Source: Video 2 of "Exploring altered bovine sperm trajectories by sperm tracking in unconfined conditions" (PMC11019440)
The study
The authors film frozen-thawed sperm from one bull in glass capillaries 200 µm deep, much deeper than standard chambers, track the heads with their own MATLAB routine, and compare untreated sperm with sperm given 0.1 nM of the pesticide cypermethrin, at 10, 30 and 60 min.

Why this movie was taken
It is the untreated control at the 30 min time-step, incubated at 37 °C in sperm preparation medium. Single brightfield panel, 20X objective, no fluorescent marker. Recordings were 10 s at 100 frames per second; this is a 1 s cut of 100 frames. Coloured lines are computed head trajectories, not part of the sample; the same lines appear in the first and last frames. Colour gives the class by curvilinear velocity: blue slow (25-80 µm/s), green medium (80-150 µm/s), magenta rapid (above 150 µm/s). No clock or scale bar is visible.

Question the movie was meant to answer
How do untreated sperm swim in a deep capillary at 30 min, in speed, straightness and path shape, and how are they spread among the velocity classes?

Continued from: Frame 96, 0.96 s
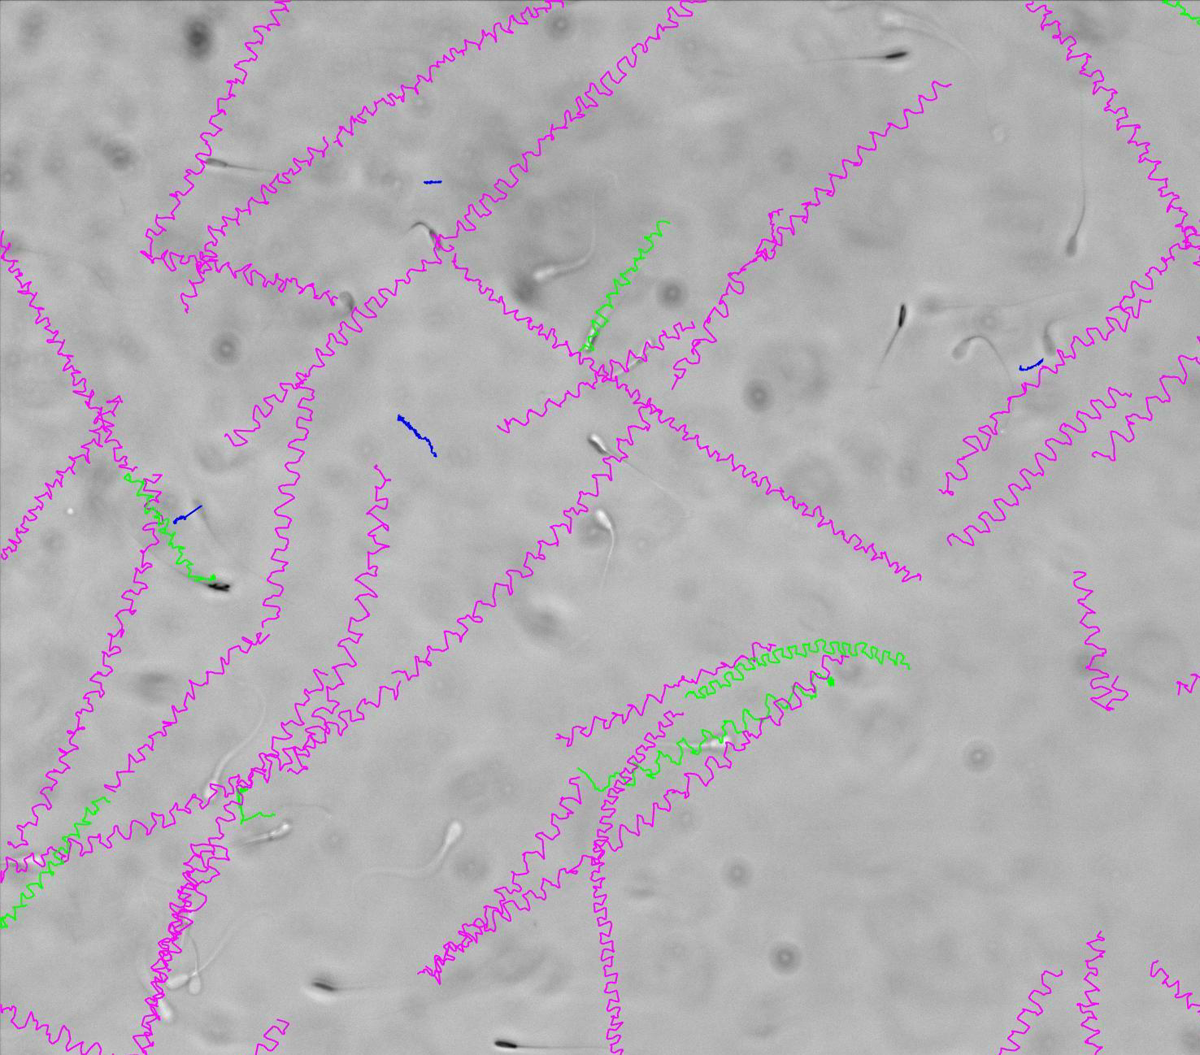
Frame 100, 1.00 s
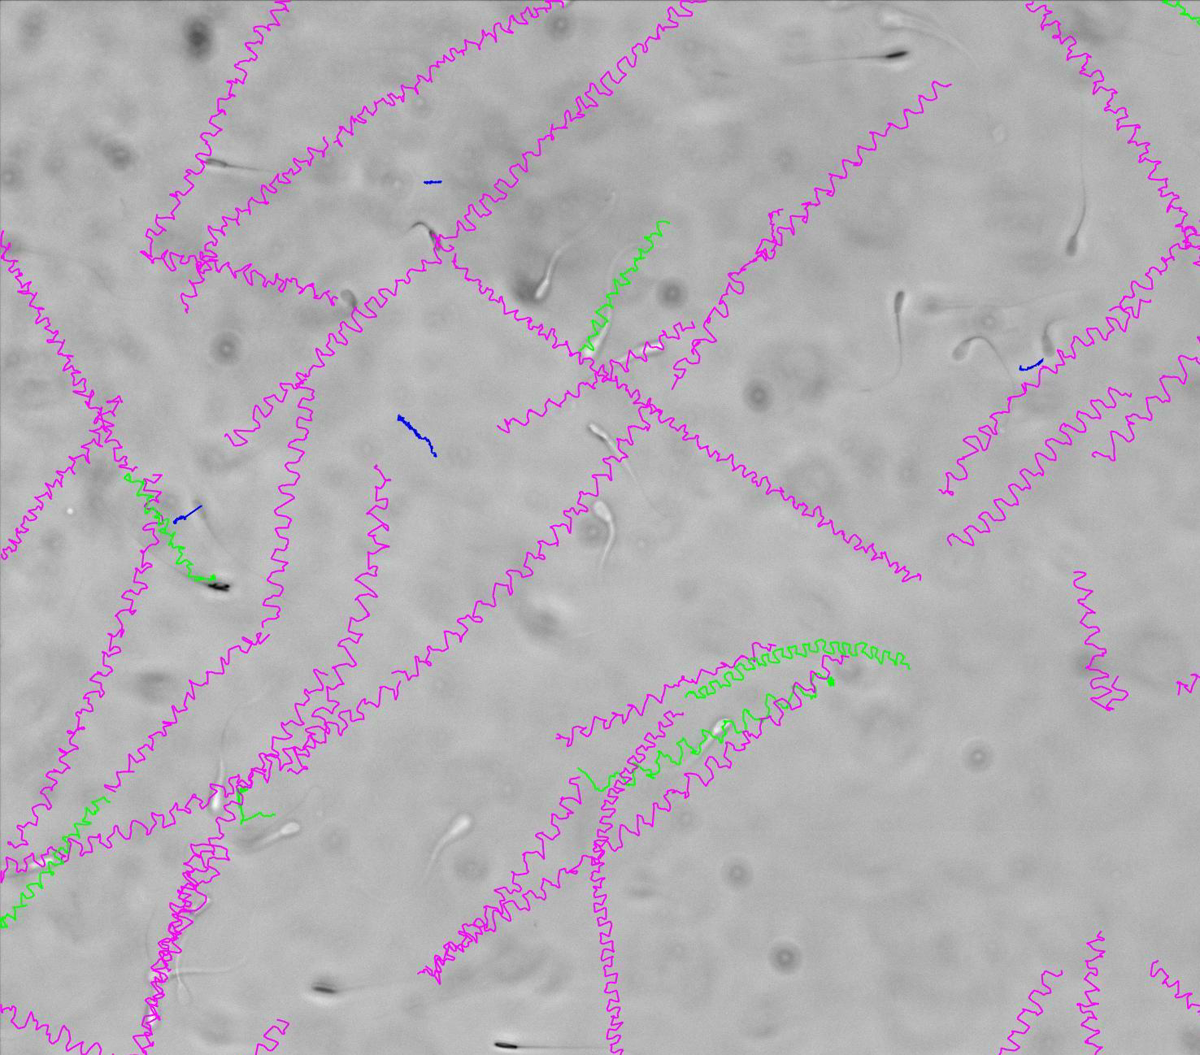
The sperm finish the clip still beating vigorously, with head turning close to the change of stroke. The untracked cell above the short, straight medium-class path swings from crosswise to steep in 0.04 s, passing edge-on at 0.98 s; that is about half a swing. The upper of two neighbours near the centre is narrow at 0.96 s, broad by 0.98 s and narrow again by 1.00 s. A sperm on a medium-class path below them also swings from crosswise to steep, so its flagellum still throws the head widely.

Over this second, bends drive progress while swing inflates curvilinear speed. The cell above the medium-class path turned edge-on about 15 times but swung only 10-11 times, so its face turning is not simply a rock tied twice to each swing, and continuous rolling at 7-8 turns per second fits better. The paths are mostly rapid and fairly straight, but many carry no sharp sperm, so they probably come from the longer recording and cannot be counted against these cells. The bent-tailed cell shifted less than half a head length and never swam, fitting a motile majority of paths beside damaged or stuck sperm.

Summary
Bull sperm swim by bending the flagellum. In sperm generally, ATP-driven dynein sliding sends bends down the tail, pushing the cell forward and swinging its head. Untracked swimmers showed this clearly: one head leaned alternately as its tail's bow reversed (0.43-0.48 s), and flat heads turned edge-on 14-20 times a second. In nine sperm followed through the clip, the main head or neck swing ran at about 6-12 Hz, each cell with its own tempo. That swing is probably not the flagellar beat itself: the tails also carry a faster component near 24-29 Hz, and in nearly all nine cells its rate equals the swing rate plus the edge-on rate. A beat of roughly 16-20 Hz, in a plane that rolls at 7-10 turns per second, would give just this pattern. Between 0.00 and 1.00 s the three central swimmers advanced about 6.5 to 7.5 head lengths on nearly straight courses, and the nine cells 5.5 to 7.6. With a 9.2 µm head (PMC9832681) that is about 50-70 µm/s of net progress.

Two sperm met head to head at about 0.11-0.14 s, passed, and had separated in opposite directions by 0.58 s. Non-advancing cells shifted by less than half a head length, so self-propulsion rather than flow explains these courses. Several sperm, including the bent-tailed one, never advanced, probably because of freeze-thaw damage or sticking.

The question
The movie answers this partly. Untreated sperm at 30 min swim vigorously and progressively, along mostly straight or gently arced zigzags without hyperactivated thrashing. Net progress was about half to two-thirds of the head's own zigzag distance, while the averaged course was almost perfectly straight. In other work, bull sperm swimming in bulk fluid also had a linearity near 54%, but were faster, at about 94 µm/s straight-line and 176 µm/s curvilinear (PMC4667638). The overlaid paths are mainly rapid, with roughly eight medium and four slow.

These are counts of path fragments, not cells. Many paths come from outside this second, clear swimmers lack paths, and non-advancing sperm mostly go uncounted, so class fractions and motility cannot be taken from it. Without a scale bar, speeds rest on head length as a ruler and are good only to about ten per cent. Three-dimensional swimming is only hinted at by focus changes and head turning.

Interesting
1. Rapid and medium sperm differ little in progress. From 0.00 to 1.00 s one rapid cell gained about 6.5-7 head lengths, and two medium cells about 5.5 and 6.3. With the head as ruler, the drawn zigzags give about 110 µm/s for one medium cell and about 120 µm/s for the rapid cell in this second, so the class probably reflects an average over a longer track. Confidence is moderate, with few cells. Test: compare straight-line speed, swing amplitude and beat frequency cell by cell over the same second.

2. Heads probably roll rather than rock. In some cells edge-on views come twice per swing, but in others only 1.1 to 1.7 times, which a rock locked to the swing would not give. Bull sperm in bulk fluid roll continuously (PMC4667638), and all progressively motile bovine sperm rolled in one study (PMC8387022), while bovine sperm without head spin lay very close to the chamber surfaces (PMC6199306). The turning heads here therefore suggest cells free of the glass, which is what a deep capillary is meant to allow. Confidence is moderate, because a flat projection cannot show the sense of rotation. Test: high-speed holography, or a label on one head face.

3. Some non-advancing heads turn slowly. One at the lower edge is dark at 0.58 and 1.00 s but grey at 0.73 s, each change lasting 0.1 s or more; a neighbour is dark at the start, grey mid-clip and dark again at 1.00 s; a third, beside the bent-tailed cell, is dark at about 0.24 s. They may be live cells stuck by the head rather than dead ones. Confidence is low to moderate, since focus or passing flow could contribute. Test: membrane-integrity and mitochondrial dyes, with non-stick glass.

